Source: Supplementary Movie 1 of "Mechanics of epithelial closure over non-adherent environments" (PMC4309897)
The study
The authors print fibronectin patterns that leave defined areas without matrix, seed sheets of cultured epithelial cells around these areas, and film how the sheets behave there. They vary the size and shape of the bare area, the cell type and cell-cell adhesion, and measure forces on the substrate.

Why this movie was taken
It is the basic description of the assay with unmodified, untreated HaCaT cells (a human skin keratinocyte line). The pattern is a large fibronectin square (about 800 µm) with a circle 100 µm in diameter at its centre that has no fibronectin and is blocked with Pluronics so that cells cannot adhere to it. Single panel, phase contrast; the red overlay marks the fibronectin-coated area and the dark circle without red is the non-adhesive area. Cells were seeded at high density, left 1-2 h to adhere, and floating cells washed off before imaging. The printed clock runs from 00:00 to 16:36 h, about 12 min per frame. Scale bar 50 µm.

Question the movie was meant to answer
What do the cells surrounding the non-adhesive circle do over time, and what does the edge of the cell sheet look like?

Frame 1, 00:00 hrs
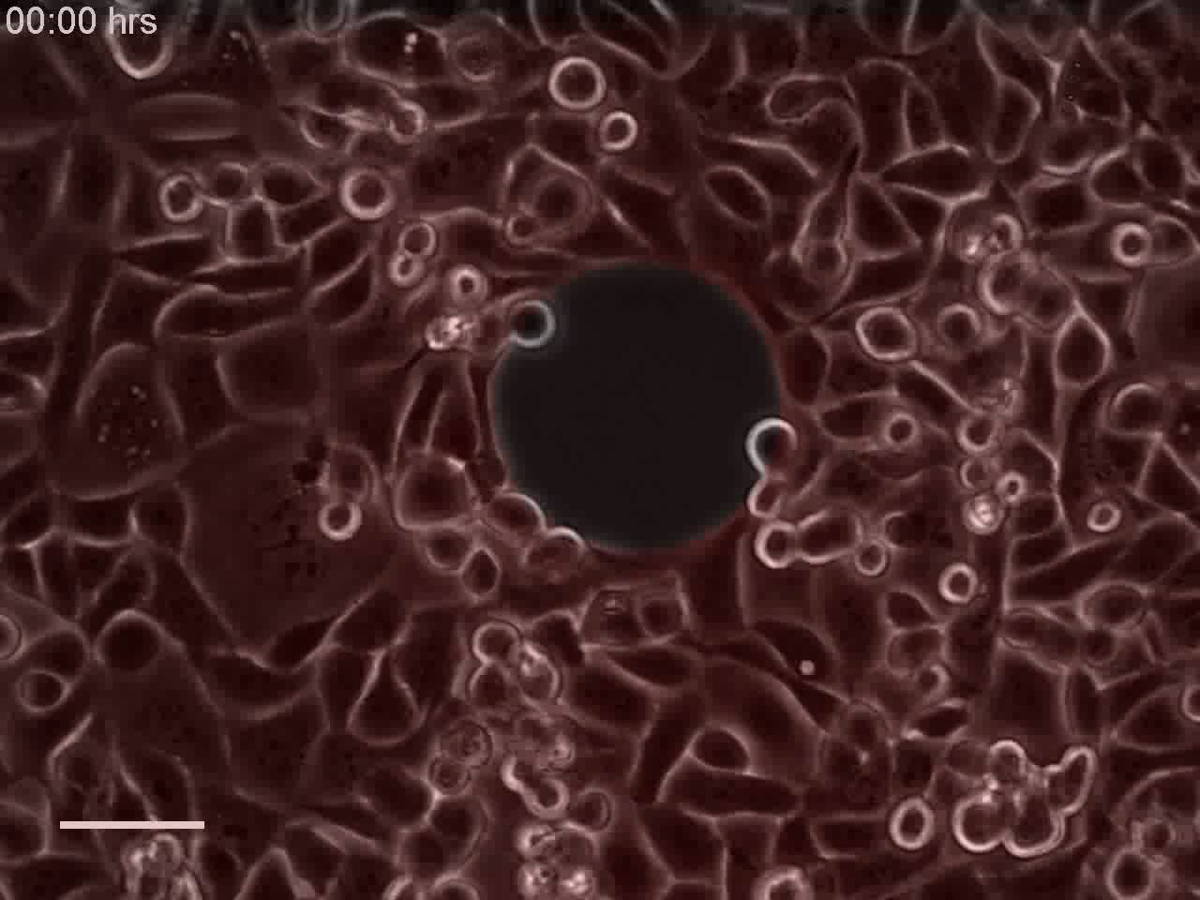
HaCaT keratinocytes are holding a nearly confluent sheet on fibronectin, and the question is what such a sheet does at a place where its cells cannot grip. Keratinocytes hold fibronectin through integrins, pull on it with actomyosin, and join one another through cadherin junctions anchored to actin. In other epithelia, gaps close either by lamellipodia crawling over matrix or by a contractile actin cable pulling the edge along. The Pluronics-blocked circle should deny lamellipodia a foothold, so any advance would probably depend on tension along the edge and on cell-cell adhesion carrying cells over the bare area.

At this point the sheet is young and unevenly settled. Most cells are flat and polygonal, pressed against neighbours, and a few are very large and thinly spread. Many others are still round and phase-bright: late spreaders, cells sitting on top of the layer, dividing cells or dying ones, which a single frame cannot separate. The circle is empty, and its rim follows the printed boundary, so adhesion alone seems to set the edge for now. Two rounded cells overhang the rim without flattening onto the bare surface, consistent with effective blocking. Phase contrast cannot show whether an actin cable already lines the edge.

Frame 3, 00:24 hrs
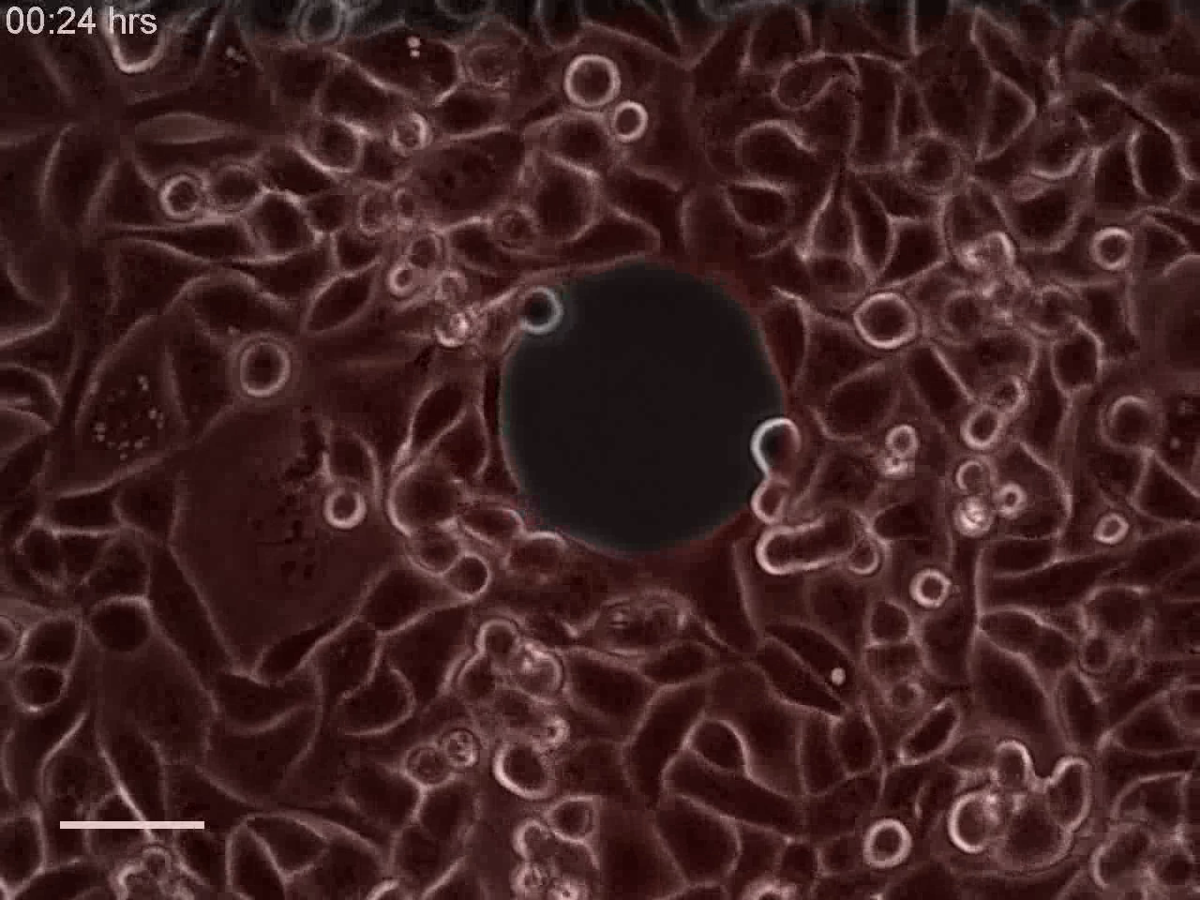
The keratinocytes are still settling and jostling on fibronectin, and the sheet has not advanced over the bare circle. The opening keeps essentially its printed outline, so the edge still stops where integrin ligand stops. Along the lower-left rim, two cells that bulged brightly at the boundary have become lower and duller and now sit more within the sheet, probably because they are spreading where they can grip. The two rounded cells overhanging the circle remain round, further evidence that the Pluronics surface offers no foothold.

Behind the edge, neighbours change shape and slide past one another, so the layer remains fluid. To the left, beside the very large spread cell, a flat polygonal cell rounds up within about 12 minutes and stays round. Such fast rounding in a healthy-looking cell is probably mitotic, as cortical actomyosin tightens and matrix adhesions loosen, although death or detachment is not excluded until it divides.

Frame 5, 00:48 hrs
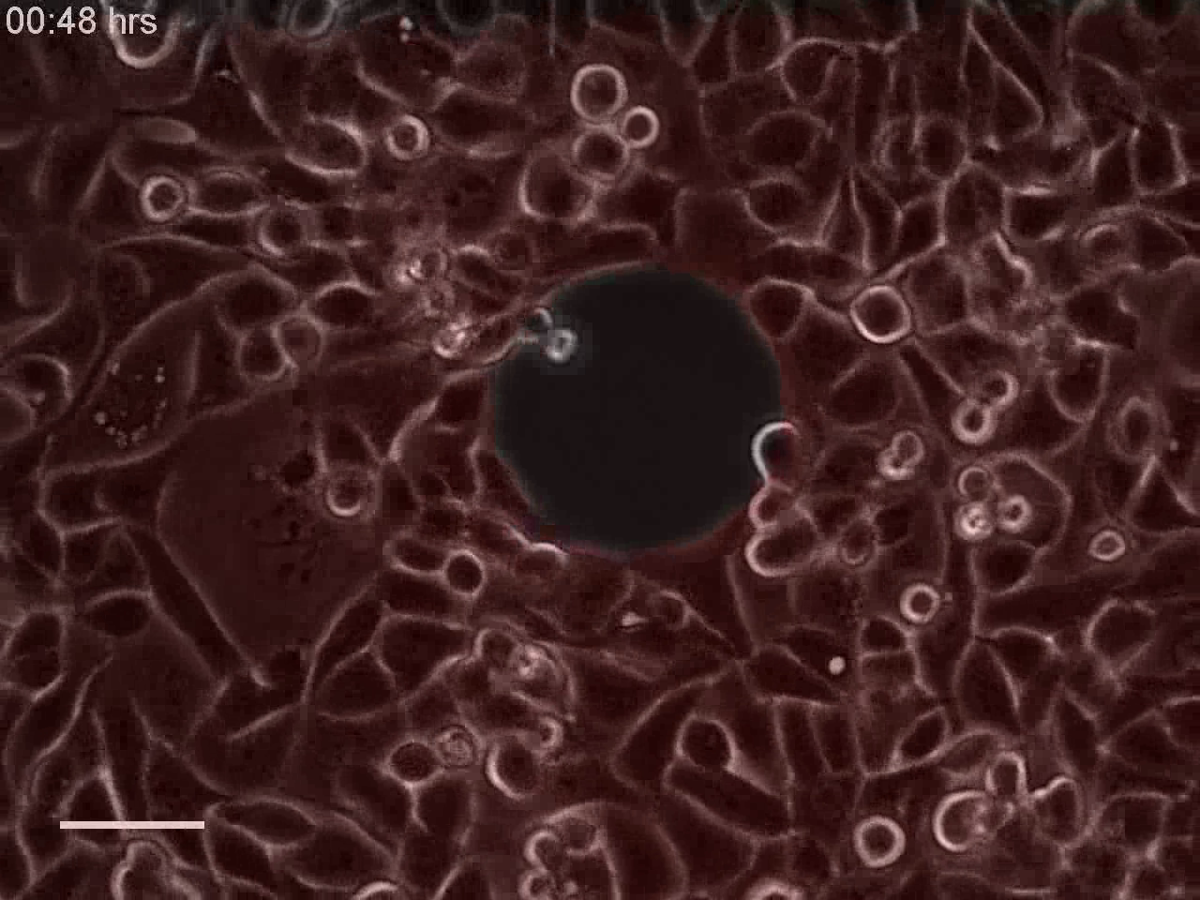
The sheet is still knitting itself together on fibronectin while adding cells, and it has not begun to bridge the bare circle. The cell that rounded up beside the very large spread keratinocyte stayed round at 00:36, and two adjoining cells occupy its place at 00:48. This supports the earlier mitosis reading: cytokinesis apparently finished within about 12 minutes, and the daughters are already becoming less bright, as expected while they re-adhere.

Left of the circle, a bulging cell flattens into the layer and its neighbours become more polygonal, probably through integrin-based spreading and tighter cell-cell contact. The rim nevertheless still follows the matrix boundary. At its upper left, the overhanging round cell has become two small, joined bodies. Their size suggests blebbing or fragmentation of a poorly attached cell, although division remains possible. The other overhanging cell, on the right, remains rounded, so neither has gained a foothold on the Pluronics surface.

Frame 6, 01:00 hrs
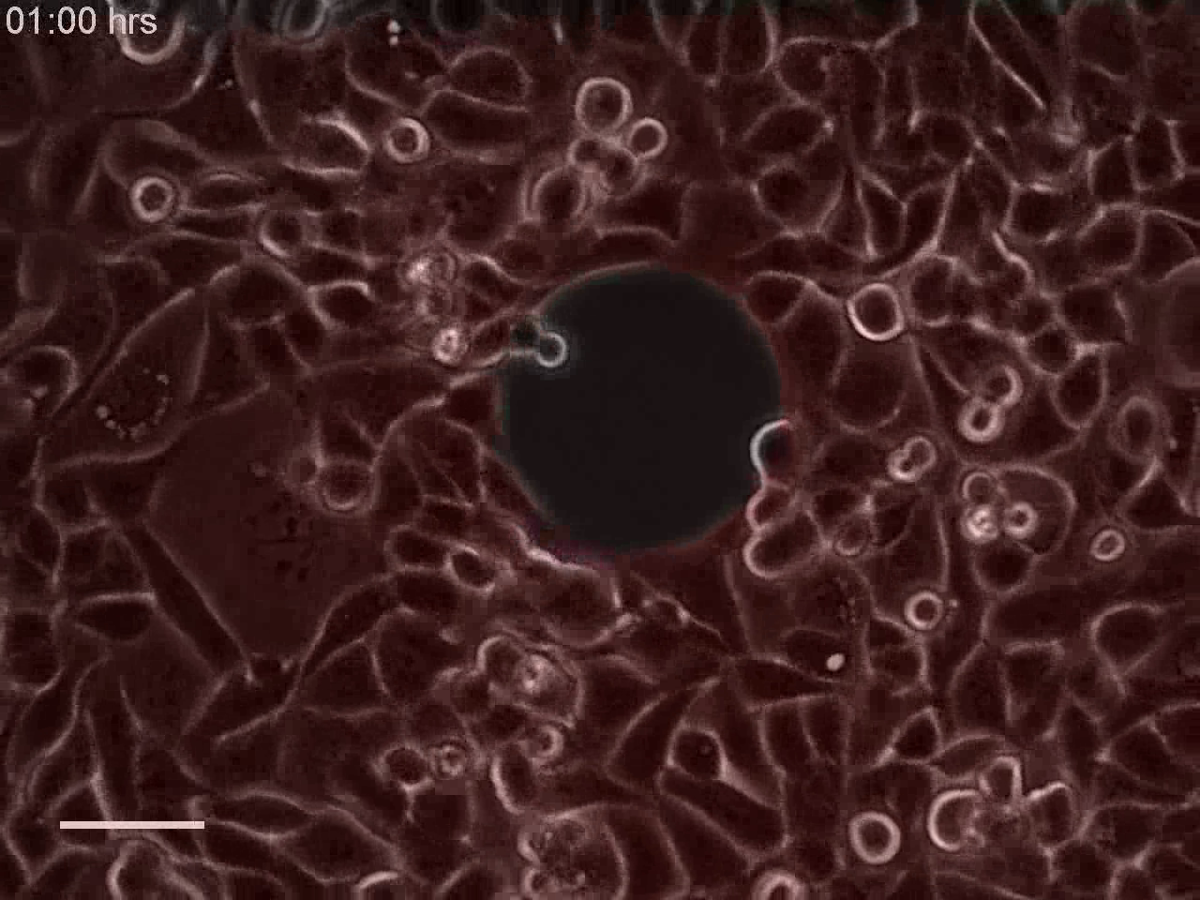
The keratinocytes are still consolidating on fibronectin, and the sheet makes no clear advance over the bare circle. The daughter pair beside the very large spread cell has lost its bright, rounded outline and flattened into the layer, as expected when integrin adhesions and cell-cell junctions re-form after mitosis. Above the circle, one plump cell has been replaced by two smaller adjoining bodies, probably another division.

At the left rim, cells are becoming lower and more elongated, and the edge between them looks slightly straighter. That could be early tension along the edge, but the change is too small to separate from ordinary spreading. Near the lower-left rim, a bright cell margin remains just behind the matrix boundary.

The overhanging body at the upper left has changed from granular to a smooth sphere, still joined to the rim by a narrow neck. This fits blebbing by a poorly attached cell better than division. The right-hand overhanging cell stays round, so the Pluronics surface still offers no grip.

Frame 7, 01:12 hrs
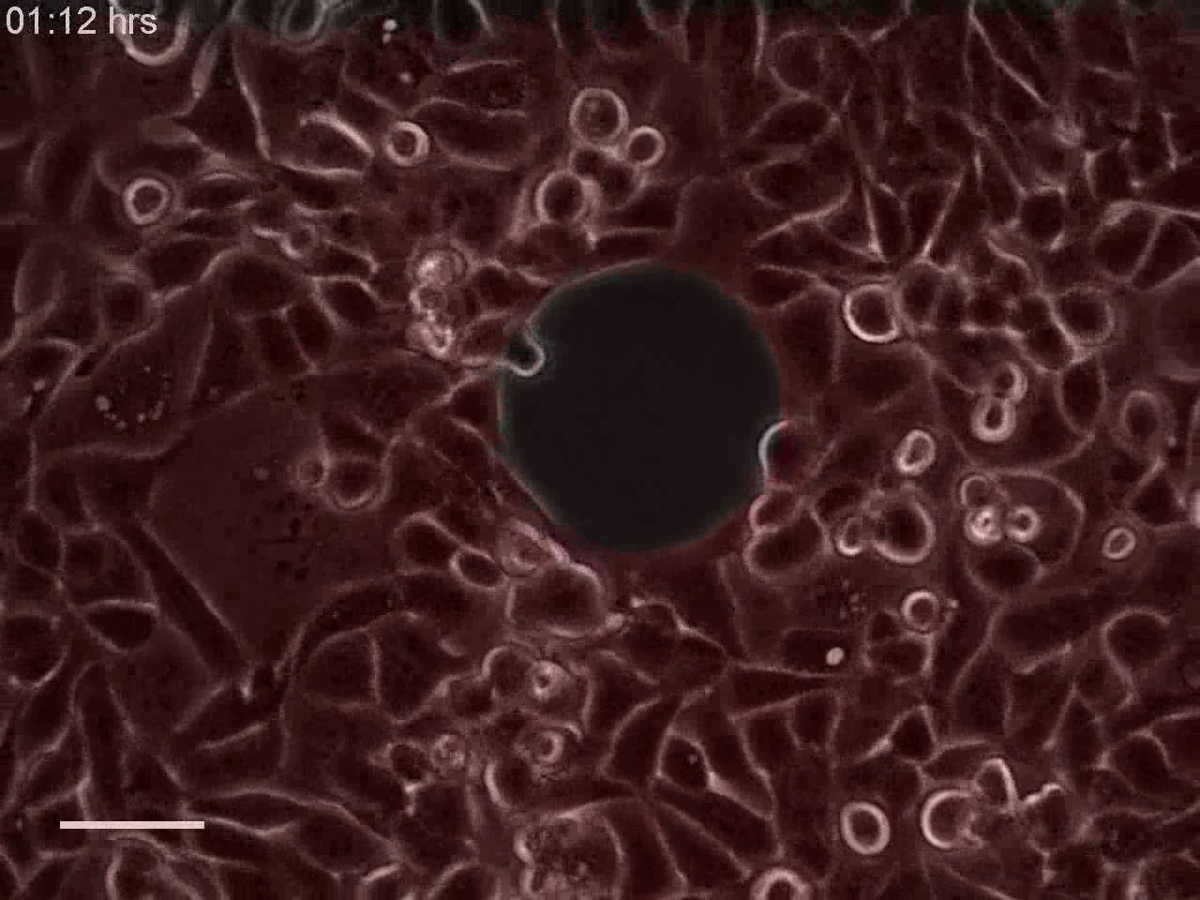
The sheet is still tightening its hold on fibronectin, and cells poorly placed over the bare circle are being drawn back toward it. The upper-left overhanging body has lost its narrow neck and now sits as a rounded bulge against the rim. Retraction of a large bleb by cortical actomyosin could explain this, as could neighbours pulling a loosely attached cell home through their junctions. The right-hand overhanging cell also protrudes slightly less, so neither is using the Pluronics surface for traction.

At the lower-left rim, the margin still looks like a short, straight segment rather than an arc. Its persistence makes edge tension a little more plausible, but the sheet has barely gained ground there, and a cell just behind the edge has become plumper and more sharply outlined.

Right of the circle, a previously flat cell has rounded up beside a small round one within about 12 minutes, probably entering mitosis, though detachment remains possible.

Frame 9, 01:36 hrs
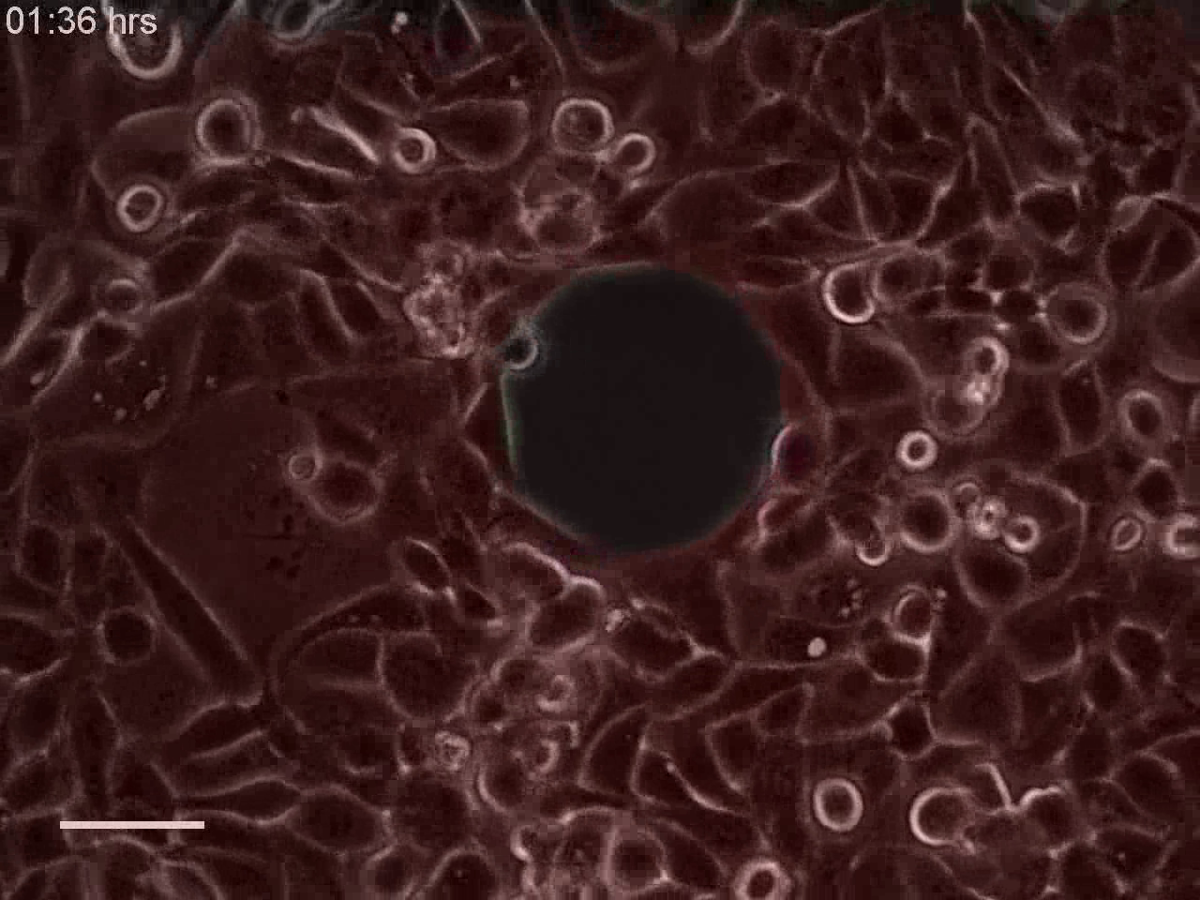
The keratinocytes along the left rim are beginning to shape the edge themselves, though the sheet has barely gained ground over the bare circle. The margin there now runs as two nearly straight segments meeting at a shallow corner, where the printed boundary is curved. Because cells cannot grip the Pluronics surface, a straight chord between anchored points suggests tension along the edge, probably actomyosin linked across cadherin junctions. This strengthens the earlier hint, although phase contrast cannot show the actin. Both overhanging cells keep receding: the upper-left bulge is smaller and duller, and the right-hand cell sits lower against the rim.

Behind the edge, turnover continues. The rounded cell right of the circle is still undivided, so mitosis remains unproven, while a flat cell far to the upper left has newly rounded up. Just above the circle, a smooth round cell has become irregular and lobed by 01:36; blebbing or early death is plausible, but a division or respreading could look similar.

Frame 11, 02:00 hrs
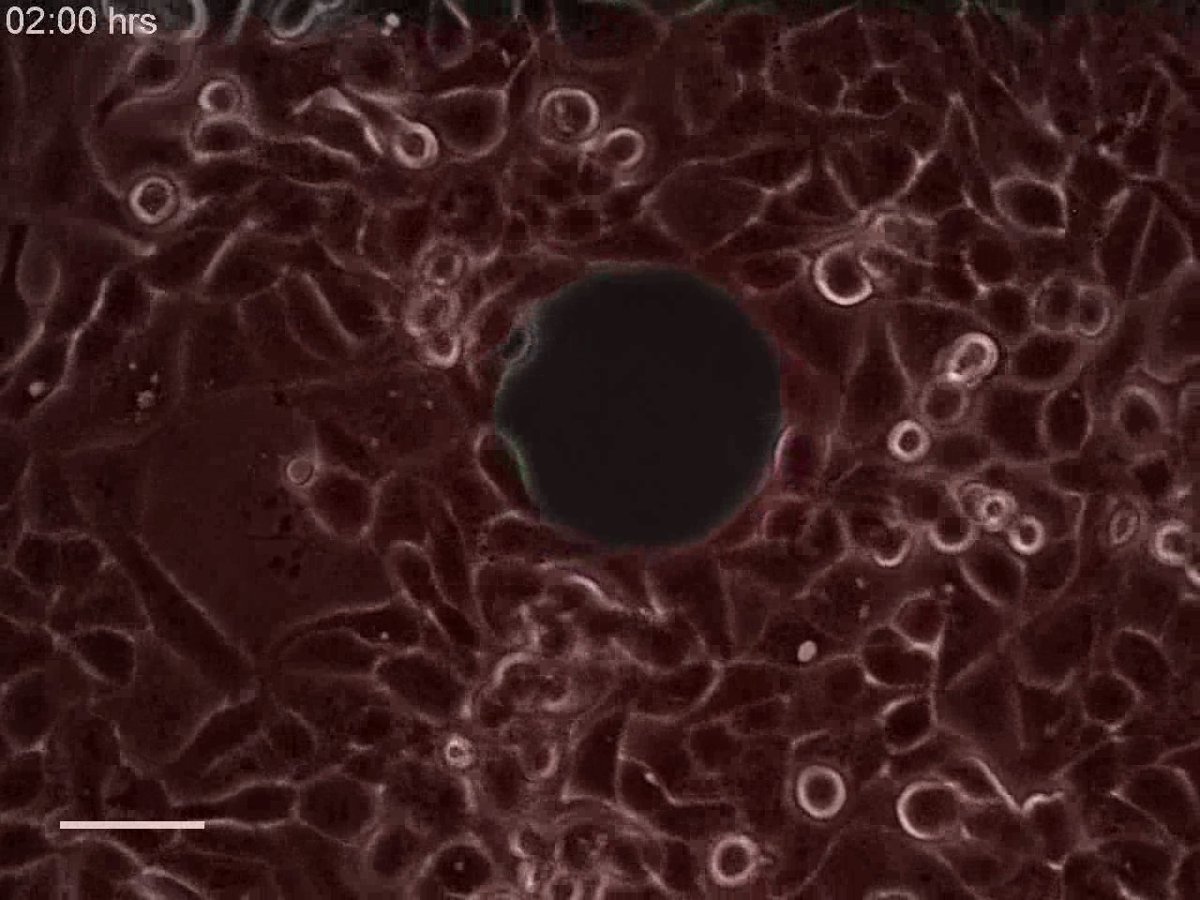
The sheet keeps growing denser on fibronectin, but its edge has made no net advance over the bare circle. Along the left rim, the straight segment of the last note has broken up: one cell now bulges past the printed line, while the margin above it bows back toward the sheet. The chord was therefore at best short-lived, which weakens the case for a stable edge cable so far. The bulge may reflect crowding or a spreading cell losing grip at the boundary. The upper-left overhanging cell is flatter and duller, still being absorbed into the rim.

The rounded cell followed just right of the circle gives way by 01:48 to smaller adjoining bodies, which begin to flatten by 02:00, so it probably divided. A rounded cell farther to the upper right and another in the upper left each stayed single at 01:48 and are pairs by 02:00, so these were very probably mitoses too. The lobed cell above the circle has given way to flat cells, which favours division or respreading over death. New daughters should raise crowding behind the edge, though this has not yet moved it.

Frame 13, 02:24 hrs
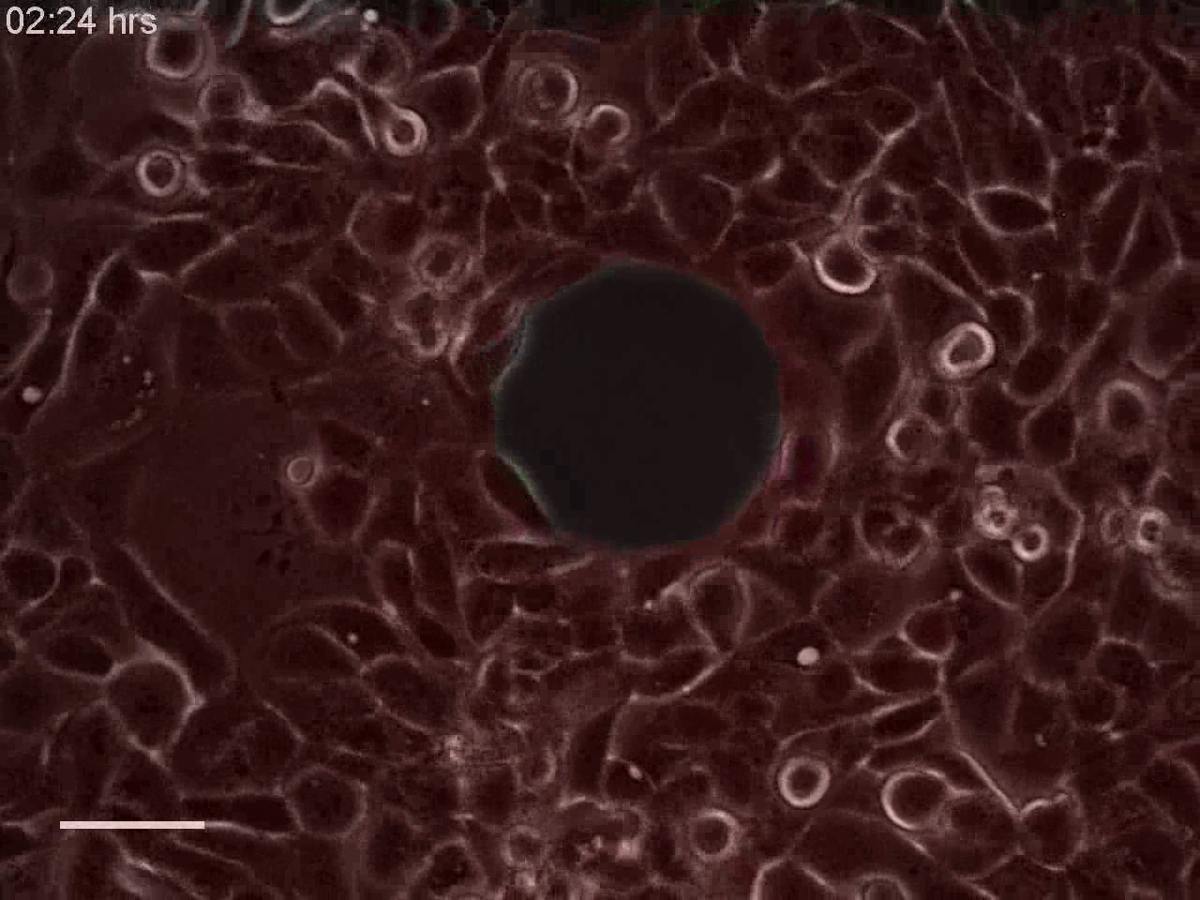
The keratinocytes are flattening into a more continuous layer on fibronectin, and the left rim is straightening again, without clear net advance over the bare circle. The bulge at the lower-left rim gave way by 02:12 to a nearly straight margin that persists at 02:24, spanning slightly inside the printed curve. This partly revives the idea of edge tension: the last note's break-up looks like a fluctuation, although cell spreading behind the edge could also smooth it. The upper-left overhanging body has now largely merged into the rim, probably held by junctions with its neighbours.

Behind the edge, the daughter pair to the right of the circle lost its rounded outlines by 02:12, as expected for post-mitotic re-adhesion. A small bright round cell nearer the circle is broader and duller by 02:24, and the heaped cells below the circle have lowered, consistent with late spreading. Another cell at the far upper left has rounded up, perhaps for mitosis.

